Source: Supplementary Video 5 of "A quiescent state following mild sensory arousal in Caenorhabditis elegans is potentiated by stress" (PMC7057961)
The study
The authors give worms brief substrate vibrations or blue light, with or without prior cellular stress or heat-shock-induced overexpression of EGF (LIN-3C), and measure movement and quiescence before and after.

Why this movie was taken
It illustrates how behaviour was scored by hand at high resolution. An unconstrained young adult hermaphrodite on an agar pad with OP50 bacteria is followed manually under a stereo microscope in white bright field; there is no fluorescent marker. The assay used worms carrying a heat-shock EGF transgene, before or 1–6 h after heat shock; which applies here, and whether a vibration falls within the clip, is not stated. Single panel. Text at top left gives the human scorer's call: locomotion (forward, pause or backward, from mid-body movement relative to the substrate) and head movement (active or quiescent, from lateral movements of head or nose independent of the body). The original recording lasted 40 s at 50 fps; this clip is downsampled to 5 fps (0.2 s per frame). No scale bar.

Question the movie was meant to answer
Can locomotion state and head movement state be scored separately by eye, and what is each doing over time?

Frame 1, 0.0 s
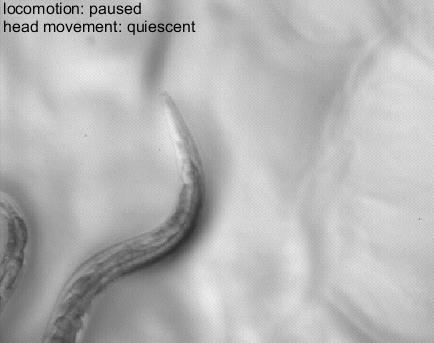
The animal is a young adult *C. elegans* hermaphrodite lying on its side on an agar pad with bacteria. It normally crawls by passing dorsoventral bends along its body. Cholinergic motor neurons contract the body-wall muscle on one side while GABAergic neurons relax the other. Command interneurons bias the circuit forward (AVB, PVC) or backward (AVA, AVD, AVE). Head and neck muscles receive additional, separate motor input, so the nose can swing and forage while the midbody stays still. That separation is what the two scores test. In other work, EGF released during cellular stress activates the ALA neuron, whose neuropeptides suppress locomotion, head movement and feeding, while vibration or light normally arouses the worm.

The scorer calls this worm paused with a quiescent head, though stillness cannot be judged from one frame. It holds a smooth S-shaped bend, so its posture is neither straight nor tightly coiled. Granular intestine darkens the thicker body, and the tapered end is clearer. I cannot firmly identify that end as head: it is slender, no pharyngeal bulbs are resolved, and a groove, possibly the worm's own track, continues beyond its tip. Whether this pause is EGF-driven quiescence or an ordinary brief stop remains open.

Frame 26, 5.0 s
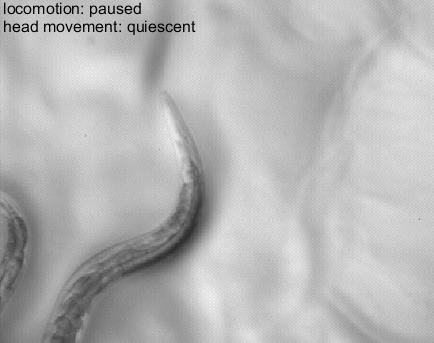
The worm stays immobile for the full 5 s, so the single-frame "paused" call is now supported by motion evidence. The visible midbody neither advances nor backs up against specks on the agar, no bend travels along it, and the slender end stays in place apart from a barely detectable shift at the tip. The forward and backward motor programs are therefore producing no net movement. The S-bend alone does not prove that muscles are actively contracting, because the cuticle, agar groove and surrounding water film can help hold a relaxed worm in shape.

In other work, awake worms usually pause briefly and keep making foraging movements with the nose. If this slender end is the head, its stillness weakens the brief-stop explanation and fits whole-animal quiescence, possibly through ALA neuropeptides. If it is the tail, these frames cannot confirm the head score. Stillness alone also cannot separate EGF-driven quiescence from other quiet states.

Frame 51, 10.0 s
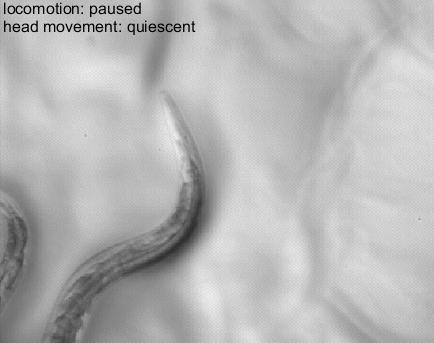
The worm keeps both motor outputs silent where they can be seen, extending its immobility to 10 s. The body bend neither deepens, relaxes nor travels, the intestinal granules hold their place relative to specks on the agar, and the slender tip makes no sideways excursion larger than frame-to-frame flicker. The body segment at the edge of view, either a loop of this worm or a neighbour, is just as still.

In other work, worms dwelling on food often stay in place but keep making small head swings and short forward or backward shifts. Ten seconds without such shifts makes ordinary dwelling less likely and favours sustained quiescence, in which body-wall muscle receives little patterned drive. ALA neuropeptides remain a possible cause, but this clip cannot show it. If the slender end is the head, foraging is suppressed as well; the scorer's call agrees, though both scores are "off" and so do not yet show that they can separate.

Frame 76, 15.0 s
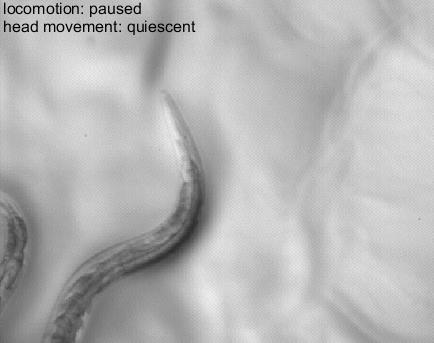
The worm stays behaviourally silent for a third 5 s stretch: no bend travels, the midbody holds its place on the agar, and the slender end makes no sideways swing. A small patch of fine stripes at the front of the dark gut flickers on and off, first at 11.4 s and several times from 13.4 s. Nothing around it moves, and it switches between only two levels, so it is probably video coding and cannot be read as pharyngeal pumping.

The anatomy leans toward this end being the head, though not decisively. The clear stretch before the dark intestine is about three body widths long, roughly what a pharynx occupies, and the tip looks blunter than a hermaphrodite's whip-like tail. If so, head and neck motor circuits are silent along with the midbody, supporting both scores. Pumping cannot be judged without a resolved grinder.

In other work, ALA-driven quiescence lasts far longer than this and can be interrupted by stimulation, so 15 s of stillness fits that state without establishing it. Because both outputs remain off together, their independence is still untested.

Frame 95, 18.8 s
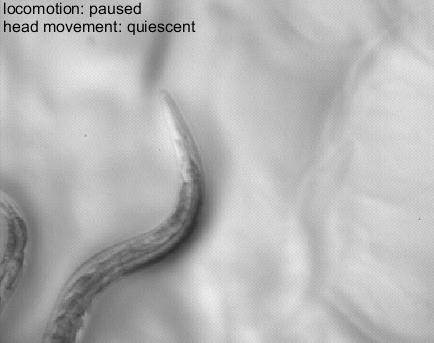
The worm remains immobile through 18.8 s, with no visible locomotor bend or head swing. Its midbody stays within a few hundredths of a body width of its starting place and its S-bend does not travel. The only change is a very slow headward stretch: since the start, tissue near the clear front has crept forward by about a tenth of a body width, and tissue farther back by less than half of that, while the agar is still. That grading suggests the front is lengthening slightly rather than the worm crawling, perhaps as muscle tone falls. In other work, activating the sleep and stop neuron RIS freezes posture and elongates mainly the anterior body (PMC6736843), so RIS joins ALA as a possible brake; the movie reports neither.

The gut shows no abrupt shortening or back-and-forth shift of its contents. In other work, feeding adults contract the body muscles about every 45–60 s in the defecation motor program (PMC4657007 gives 50–60 s), so missing one in under 19 s says little about whether that rhythm is suppressed. Continued stillness fits sustained quiescence but adds no evidence for its cause. Only a change in one score without the other, or a response to a stimulus, would be more informative.

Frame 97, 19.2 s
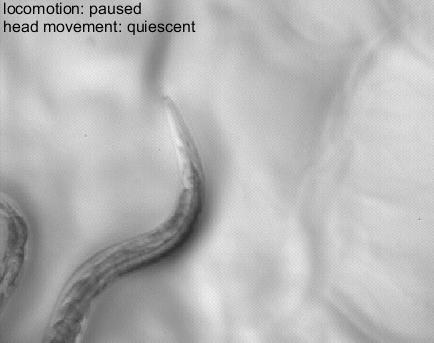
The worm breaks its long stillness abruptly and slides along its own body path, away from its probable head end. By 19.0 s, within one 0.2 s step, every visible part of the body is moving, at about half a body width per second. By 19.2 s the tip has withdrawn by about a quarter of a body width, and the gut granules and midbody by about a fifth, while specks on the agar stay put. The visible body is therefore translating, so the anterior body contraction of defecation is less likely. The front slips slightly farther than the rear in the first step, perhaps taking back the slow stretch of the preceding seconds as muscle regains tone.

If this end is the head, a reversal is starting: AVA, AVD and AVE would recruit the A-type motor neurons that drive backward bending. If it is the tail, the same motion is forward. The tip follows the body curve without an independent sideways swing, consistent with a quiescent head score. The call still reads "paused" although the midbody has already moved, so the score trails the animal. The agar does not shake or blur at the onset, which argues against a visible jolt but cannot exclude a small vibration. A spontaneous start is equally possible, and in other work feeding adults often retreat briefly around defecation (PMC4657007); the tail is out of view.

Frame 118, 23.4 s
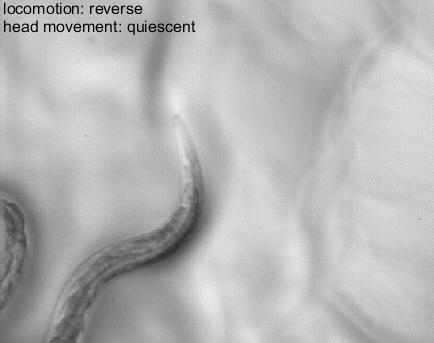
The worm's first backward slip dies away within half a second and gives way to a slow reversal while its head stays passive, so the two scores separate for the first time. The opening slip ends by 19.6 s; from then the body creeps at roughly an eighth of a body width per second, about a quarter of the starting speed. The scorer's call follows the same sequence slightly late: "reverse" at 19.4 s, "paused" from 19.8 s, and "reverse" again from 20.4 s, while head movement remains "quiescent". Over 4.2 s the tip and the border with the dark gut retreat by roughly two thirds of a body width. The reverse call, with the tip trailing, strongly supports its being the head. The bend stays nearly fixed on the agar as tissue slides through it, so relative to the body it travels headward, as expected when A-type motor neurons drive a backward wave.

This is a brief jerk and then a creep, far slower than a vigorous escape reversal in other work, suggesting that backward drive starts in a burst and is then only weakly sustained. The nose follows the curve without swinging. Quiescence signalling could be silencing head circuits, but in other work RIM tyramine also suppresses head swings during touch-evoked reversals (PMC3614513), so the still head alone does not identify ALA. No stimulus is visible.

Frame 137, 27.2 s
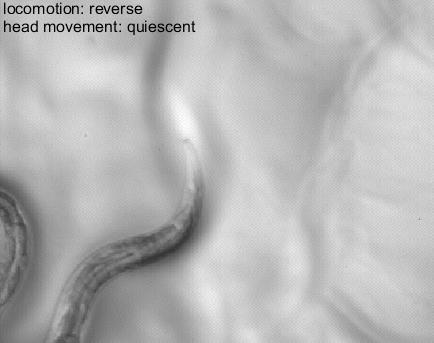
The worm keeps reversing and gains some speed, so backward drive is being sustained rather than fading away. The nose retreats by a little under a body width in 3.8 s while the gut behind it slides about two thirds of one. After about 25 s the pace rises by roughly half or slightly more, though it is still only a creep and stays slower than the first slip at 19 s. The S-bend holds its place on the agar as gut and probable pharynx slide through it. A-type motor neurons are therefore probably passing bends headward along the body. In the loop at the edge of view, the internal texture shifts too, as expected if it is the same worm's posterior body.

The head still follows passively: the nose backs along the curve, leaving a lengthening empty groove, without a side-to-side swing. The tip looks blunter at 27.2 s, which favours a head but is not a head movement. Locomotion has thus resumed for several seconds without foraging, so the two outputs are separable here. Either quiescence signalling or reversal-linked head suppression could explain this.

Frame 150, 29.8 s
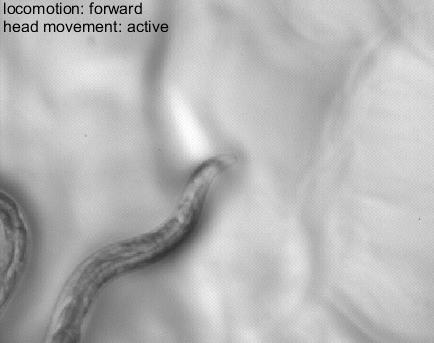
The worm ends its reversal, wakes its head and turns onto a new forward path. Backward creep continues in a last slip until about 28.2 s and then stops: from 28.4 to 28.8 s the body barely moves. In that gap the head takes over. Its tip darkens at 28.2 s, when the head is first scored active, bends sideways out of its groove at 28.4–28.6 s, and is sharply turned from its old track by 29.0 s. The call still reads "reverse" at 28.4–28.6 s and "paused" at 28.8–29.2 s, but the picture shows the turn beginning just as backward motion runs out. From 29.0 s the gut's front border moves headward, covering nearly half a body width by 29.8 s, about three times as fast as the reversal, so drive has probably shifted from A-type to B-type motor neurons. Head muscles thus activate before forward travel; in other work, SMD, RMD and RIV neurons shape such bends.

This independent swing confirms the head. A still body with an active head now complements a reversing body with a quiescent head, so either output can run without the other. Release at the reversal's end fits reversal-linked head suppression; in other work, an escape reversal with a still head is followed by a deep head bend and forward travel (PMC3614513). That cannot explain head stillness during the initial pause. Quiescence has at least temporarily lifted; no stimulus is visible.

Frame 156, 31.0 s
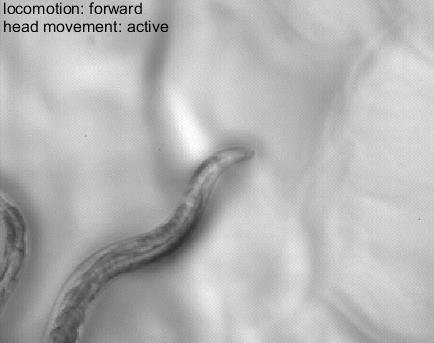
The worm sustains forward crawling and lays down a new path, so the switch out of reversal was not a momentary twitch. The front border of the gut advances steadily by about half a body width in 1.2 s, while the neck bend stays nearly fixed on the agar. Tissue therefore slides through the bend, which travels tailward relative to the body. This is expected if AVB and PVC now bias the circuit forward and B-type motor neurons drive the muscle. The loop at the edge of view also changes its outline and texture, consistent with the rear body following.

The nose extends at first, then stalls as the gut keeps advancing, and by 31.0 s its tip hooks to one side. That supports the "active" head score, with head muscles steering independently of midbody travel. The nose also sharpens from a blur, perhaps because it is tilting out of plane and back. Renewed steering and propulsion argue against continuing deep quiescence, but do not reveal what ended the pause.

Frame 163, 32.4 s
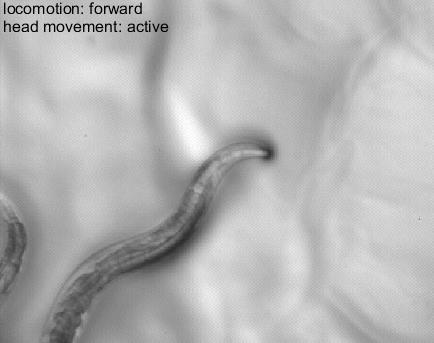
The worm keeps crawling forward while its head makes a separate, largely out-of-plane movement. The gut's front border advances by roughly half a body width in 1.4 s, about a quarter slower than before. The neck bend stays nearly fixed on the agar as tissue passes through it, so the bend still travels tailward in the body, as expected from continuing B-type motor neuron drive.

Between 31.2 and 31.4 s the nose reaches forward quickly as a faint blur, then by 31.8 s its tip becomes dark and stays so while advancing slowly. The tip probably leaves the focal plane by lifting or dipping, although refraction in the surrounding water film could contribute. In other work, the head muscle quadrants are innervated separately enough to bend left-right as well as dorsoventrally; in a worm on its side, left-right bending appears as a change in depth. This fits renewed exploration, but sideways swings here are small, and a score based on them could underestimate head activity in depth.

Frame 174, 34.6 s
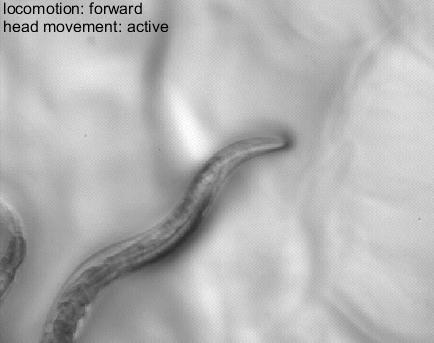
The worm briefly loses forward drive while its head keeps foraging, then resumes crawling. From 32.6 to 33.2 s the body all but stops, advancing only about a twentieth of a body width. During this lull the nose swings to one side. It swings back from 33.4 to 34.0 s as the body moves again, and out once more by 34.6 s, each time by about one nose width. The neck and midbody hold nearly the same bend, so the head muscles are producing these swings. The tip also loses its dark rim at 34.2 s, consistent with further movement in depth.

The scorer calls "paused" at 33.0–33.6 s and "forward" again from 33.8 s, about 0.4 s behind the body's own stop and restart. The creep visible inside the scored pause is therefore mostly a late call; the lull itself is close to a full stop in B-type motor drive. Over the whole 2.2 s the body advances only about a third of a body width. Unlike the opening pause, this one spares the head, as in an awake worm's ordinary brief stop. It therefore shows that immobility alone does not define quiescence, whereas the head score helps distinguish the two. Nothing here identifies what lifted the earlier quiet state.

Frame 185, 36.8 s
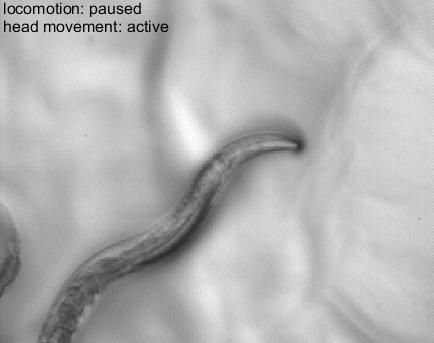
The worm keeps foraging with its head while its forward drive comes in surges. The nose hooks to one side from 35.0 to 35.6 s as the body creeps forward, holds until about 36.0 s, and springs back by roughly one nose width by 36.4 s as forward motion nearly stops. At 36.6–36.8 s the body then surges ahead at about half a body width per second, as fast as in its first forward run, just before and as the nose starts to bend over again. The hook unbends where it formed instead of passing into the neck, so it is a local head swing rather than a locomotor bend. In other work, SMD neurons drive such head-casts on top of slower crawling undulations set by B-type motor neurons (PMC7014571), and RMD neurons contribute to head bending.

Overall the body advances about half a body width in 2.2 s along a nearly fixed neck bend, and the edge loop draws back as if the rear follows. The call "paused" at 36.6–36.8 s falls on the surge, not on the lull about 0.4 s earlier, so it is a late score rather than a loss of drive at that moment. Halting movement with frequent head-casts resembles dwelling on food, unlike the silent opening pause.

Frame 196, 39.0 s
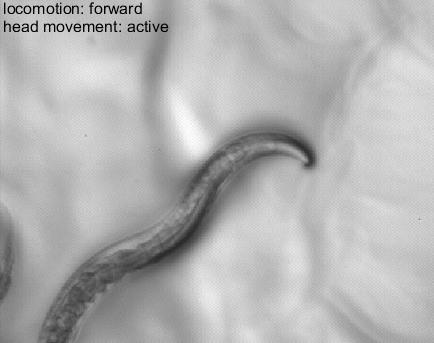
The worm crawls forward in short, halting steps while its head keeps foraging, swinging twice toward the same side. The nose hooks over by 37.2 s, straightens by 38.0 s, and hooks again by 38.6 s, deepening by 39.0 s. Head muscles on the inner side of the hook are probably contracting rhythmically, with SMD and RMD neurons as likely drivers.

The neck and midbody advance by about three fifths of a body width overall. They move fast until about 37.2 s, nearly stall from 37.6 to 38.2 s as the nose straightens, then surge again from 38.4 s as it bends. The scored pause, 38.0–38.4 s, again trails this lull and overlaps the restart. Counting the swings since 33.4 s, four forward surges have now each come with a bend toward this side, and each unbending has come with slowing or a lull. Head and body therefore probably share some drive, as in other work where SMD head-casts are nested within particular phases of the crawling rhythm (PMC7014571). A mechanical link, with the advancing body helping to bend the nose, is also possible.

Separable scores thus need not mean independent circuits. The worm now resembles an awake, slowly exploring animal; what ended its initial quiescence remains unknown.

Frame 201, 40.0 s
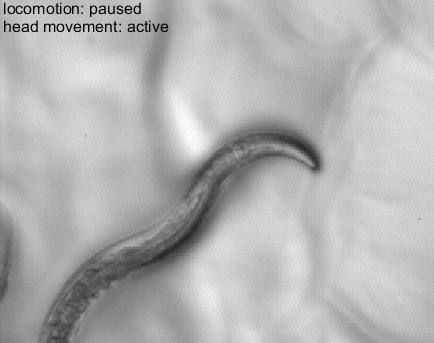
The worm eases off the forward drive and relaxes its head hook, ending the recording in another pause scored with an active head. The nose unbends mainly from 39.0 to 39.6 s and moves on by roughly a quarter of a body width, while the neck and midbody creep forward by less than that. Forward motion drops sharply at 39.6 s and stays slow, and the "paused" call arrives at 40.0 s, the same 0.4 s delay as in the earlier pauses. The nose is nearly still by then, so the "active" call probably reflects the recent swing.

The sharp hook relaxes near the tip while the broader head curve persists. The hook was therefore probably a local foraging swing; the broader curve could be the start of a locomotor bend, but it has not travelled into the body. Propulsion fades again as the nose unbends, which adds to the evidence for shared head and body drive.

Across the clip, the worm has paused with a quiet head, reversed with a quiet head, and paused or crawled with an active one, so the two scores separate by eye. The initial silence fits whole-animal quiescence, but neither its cause, including EGF–ALA signalling, nor what lifted it can be determined here.

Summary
The worm crawls by passing body-wall muscle bends along its body. Command interneurons and A- or B-type motor neurons are thought to set backward or forward travel, while head muscles receive partly separate input for foraging. The worm stays still from 0 to about 18.8 s, with no bend travelling and no nose swing; only a very slow headward stretch of the front, about a tenth of a body width, is measurable. By 19.0 s the whole visible body slips abruptly backward along its own track at about half a body width per second, slows within half a second, and then creeps backward at about an eighth of a body width per second, somewhat faster after 25 s, while the nose trails passively. Backward motion stops after 28.2 s. The nose bends out of its groove at 28.4–28.6 s, and from 29.0 s the worm moves forward on a new path. It then advances in surges, with lulls near 33, 36.3, 38 and 39.8 s, while the head keeps foraging. The opening stillness fits whole-animal quiescence, but neither EGF–ALA signalling nor a stimulus can be identified.

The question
The movie answers clearly, for this worm, that the two states can be scored separately by eye. At 0–18.8 s locomotion is paused and the head quiescent; at 20.4–27.8 s the body reverses with a quiescent head; at 34.6 s both are active; in the scored pauses starting at 33.0, 36.6, 38.0 and 40.0 s the head is active. Two kinds of pause with opposite head scores are the strongest evidence. The timing is less exact: locomotion calls trail the body's motion by about 0.4 s throughout, so the pause scored at 36.6–36.8 s falls on a forward surge and "reverse" is still shown at 28.4–28.6 s when the body has nearly stopped. The movie does not show whether this is the scorer's delay or an offset of the text. The separation survives realignment, because the nose swings during the true lulls at 32.6–33.2 and 37.8–38.2 s. Movement in depth remains hard to score. Separate scores do not prove independent circuits or show the cause.

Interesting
First, the body resumes movement about 9 s before the head. Backward circuits may escape quiescence first, or reversal may itself hold the head still, as RIM tyramine does in touch-evoked reversals (PMC3614513). The order is clear; the cause is uncertain. Calcium imaging of ALA, RIS, AVA, RIM and head motor neurons, plus tyramine-deficient worms, could separate these explanations.

Second, between 33.4 and 39.4 s four forward surges each coincide with a nose bend toward the same side, and motion slows as the nose unbends. Head and body may share drive, as when SMD head-casts are nested in the crawling rhythm (PMC7014571), or the advancing body may bend the nose mechanically. Confidence is moderate, from four cycles in one worm; longer tracking with cross-correlation, then silencing SMD or RMD, would test it.

Third, the nose blurs and darkens at 31.2–31.8 s and loses its dark rim at 34.2 s, probably by moving in depth. Confidence is moderate, since the water film can alter contrast. Simultaneous side-view or volumetric imaging could show whether lateral scoring misses head activity, including during apparent quiescence.

